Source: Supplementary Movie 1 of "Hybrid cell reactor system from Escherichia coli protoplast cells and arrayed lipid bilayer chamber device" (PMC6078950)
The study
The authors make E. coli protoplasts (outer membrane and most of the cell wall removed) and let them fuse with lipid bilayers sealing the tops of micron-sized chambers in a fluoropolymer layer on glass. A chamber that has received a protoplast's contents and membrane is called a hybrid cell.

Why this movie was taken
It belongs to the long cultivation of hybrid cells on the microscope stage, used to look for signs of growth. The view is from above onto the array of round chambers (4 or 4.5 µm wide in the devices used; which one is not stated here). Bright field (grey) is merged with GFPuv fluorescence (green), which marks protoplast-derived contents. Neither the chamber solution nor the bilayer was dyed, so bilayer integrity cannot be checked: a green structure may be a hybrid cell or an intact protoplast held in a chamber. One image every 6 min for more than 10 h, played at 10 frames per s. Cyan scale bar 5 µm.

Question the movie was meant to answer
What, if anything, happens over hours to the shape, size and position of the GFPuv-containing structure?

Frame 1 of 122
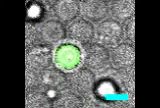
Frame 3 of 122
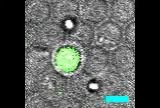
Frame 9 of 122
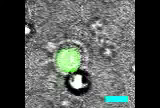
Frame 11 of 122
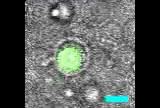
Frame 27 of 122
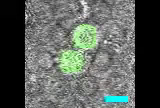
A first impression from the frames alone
Membrane-like outline covers a neighbouring chamber before GFPuv appears there in one step. Frames show: the refractile rim starts close around the body, widens on one side from about frame 7, and becomes a pear shape over one neighbouring site by frames 18-25. The GFPuv disc keeps its width and the extension shows almost no GFPuv. Between frames 25 and 27 a chamber-sized GFPuv body appears at that site, and the pear outline is no longer evident. Knowledge: wall-less bacteria can make excess membrane, and planar bilayers can fuse or break when pressed together. Inference: a blister low in GFPuv may have spread over the neighbour's sealing bilayer, then fused or failed and let contents enter. This would be a way for a hybrid cell to colonise a second reactor without dividing. Growth, osmotic swelling and lipid flow all remain possible. It is odd that the bulge holds so little GFPuv if it is continuous with the cytoplasm; it may be very thin, or an outer lipid sheet separate from the GFPuv compartment.

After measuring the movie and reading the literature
Bacterial bulge leans over neighbouring well before filling
In one movie, a wall-less bacterial body in a tiny well developed a faint one-sided bulge over the next well, which became filled with the body's green protein between two images as the first well dimmed, but whether the bulge was membrane or opened the well was not tested.

What could not be tested comes first. No membrane or chamber dye was used, the merge is clipped and compressed, and images are 6 min apart. Whether the outline is membrane, whether the second well was sealed, and whether the bulge opened it are therefore all untested. The case rests on one body; 0 of 1 other movie repeats it.

What is seen. A body filling one well has a bright rim, lopsided from the first frames. On the side of one neighbour the rim moves out from 18-19 px to 31-32 px (6.6 um) by files 19-25, past that neighbour's centre, while the opposite side stays at 11-14 px and the green disc keeps its width. Medians show a pear shape. A fixed pear-shaped score rises more there than at 20 of 20 control pairs of empty wells and is highest of the six directions, but in absolute terms 2-4 of 20 controls match it. An earlier template test looked stronger but control boxes behave the same way, so I withdraw it. The outline is probably real; complete covering is not shown.

Between files 26 and 27 the neighbour becomes green in one step and the first body dims. At file 35 a third well fills, and the two older wells together lose 33.5 units in one frame, against at most 9.4 in any other later frame. Mean signal per filled well falls to 0.60-0.70, depending on disc size. Equal sharing among three wells predicts 0.667, so this fits but does not prove sharing, and the two wells fell unequally. It does argue against separate protoplasts landing, and for wells fed from one connected body.

Against a causal role for the bulge, the third well filled without a clear outline beforehand and with debris beside it, so an outline preceded 1 of 2 fillings. An oil-lipid lens, outer-membrane remnant, swelling or chance rupture remain possible. Low GFPuv in the bulge may only reflect a thin layer missed by the confocal section.

Movie 2 shows late, nearly concentric rim growth and no neighbour filling.

The paper reports expansion and protrusion in these movies and cautions that intact protoplasts may be responsible. Neither the passages read, the five figures nor the supplement text mentions a neighbour filling. The nearest opened paper, PMC7434903, describes Bacillus L-form material spilling into adjacent channels in sequence. What remains new is a single E. coli example in a well array, with a bulge seen before filling and dimming of older wells as new ones fill.

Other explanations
1. Defocus fringe or background texture read as an outline: 0.2. For: focus drifts; 2-4 of 20 control well pairs reach the late pear score; texture reproduces everywhere. Against: rim at 31-32 px on one side only; rise in score larger than 20 of 20 controls.
2. A second protoplast landing on site 2: 0.07. For: floating debris. Against: body 1 dims in the same frame, and both older wells dim when the third fills.
3. Real bulge but not cytoplasm: outer-membrane remnant, vacuole or hexadecane/lipid lens: 0.2. For: almost no GFPuv; lipid-in-hexadecane device; outer membrane outgrows inner in Deinococcus spheroplasts. Against: nothing decisive.
4. Osmotic swelling or overflow rather than membrane growth: not excluded, about equal.
5. Site 2 opened for an unrelated reason (bilayer rupture, solution or debris movement), the bulge being incidental: 0.3. For: third well filled without outline, with debris beside it at files 35-37. Against: no debris seen over site 2 at file 26.
These overlap and do not sum to one.

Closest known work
Nearest: PMC7434903 (opened, passages): Bacillus subtilis L-forms; in rare 'accidents' material spilling from a filled channel sequentially entered adjacent channels. Same: wall-less bacterial material overflowing into neighbouring compartments in order. Left as new: E. coli-derived body, wells meant to be lipid-sealed, a bulge seen before one-step filling, and a soluble marker falling in older wells as a new one fills.
PMC6078950 (source, opened): expansion and protrusion, not neighbour filling.
PMC6463199 (opened, passages): E. coli giant protoplasts, 20.4% of 1441 deformed without dividing; no well-to-well transfer.
PMC7991099 (opened, passages): E. coli L-form deformation in a microfluidic device; no chamber entry found in those passages.
PMC7582836 (opened, passages): review; outer membrane outgrows inner in Deinococcus spheroplasts, vacuoles form.
PMC3368840, PMC4458879: seen in search results only.

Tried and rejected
Outline template over time and against displaced positions: withdrawn, since 6 of 6 control boxes behave alike. Arc score: confounded by a static chamber. Outline over site 3 before its filling: its template rises no more clearly than controls, so no covering is claimed. Precise 2/3 sharing: ratio varies 0.60-0.70 with disc radius; summed signal across the step 0.89-1.05 of before, so exact conservation is not claimed. Halving at the first filling: not measurable, body 1 is clipped (removing remaining clipped pixels did not change the third-filling ratio). Faint GFPuv in the bulge: codec blocks. Early registration poor (correlation 0.25-0.33), so no claim about disc drift against wells. First Movie 2 script failed, rerun. Late GFPuv loss (sum 137 to 39) not interpreted.

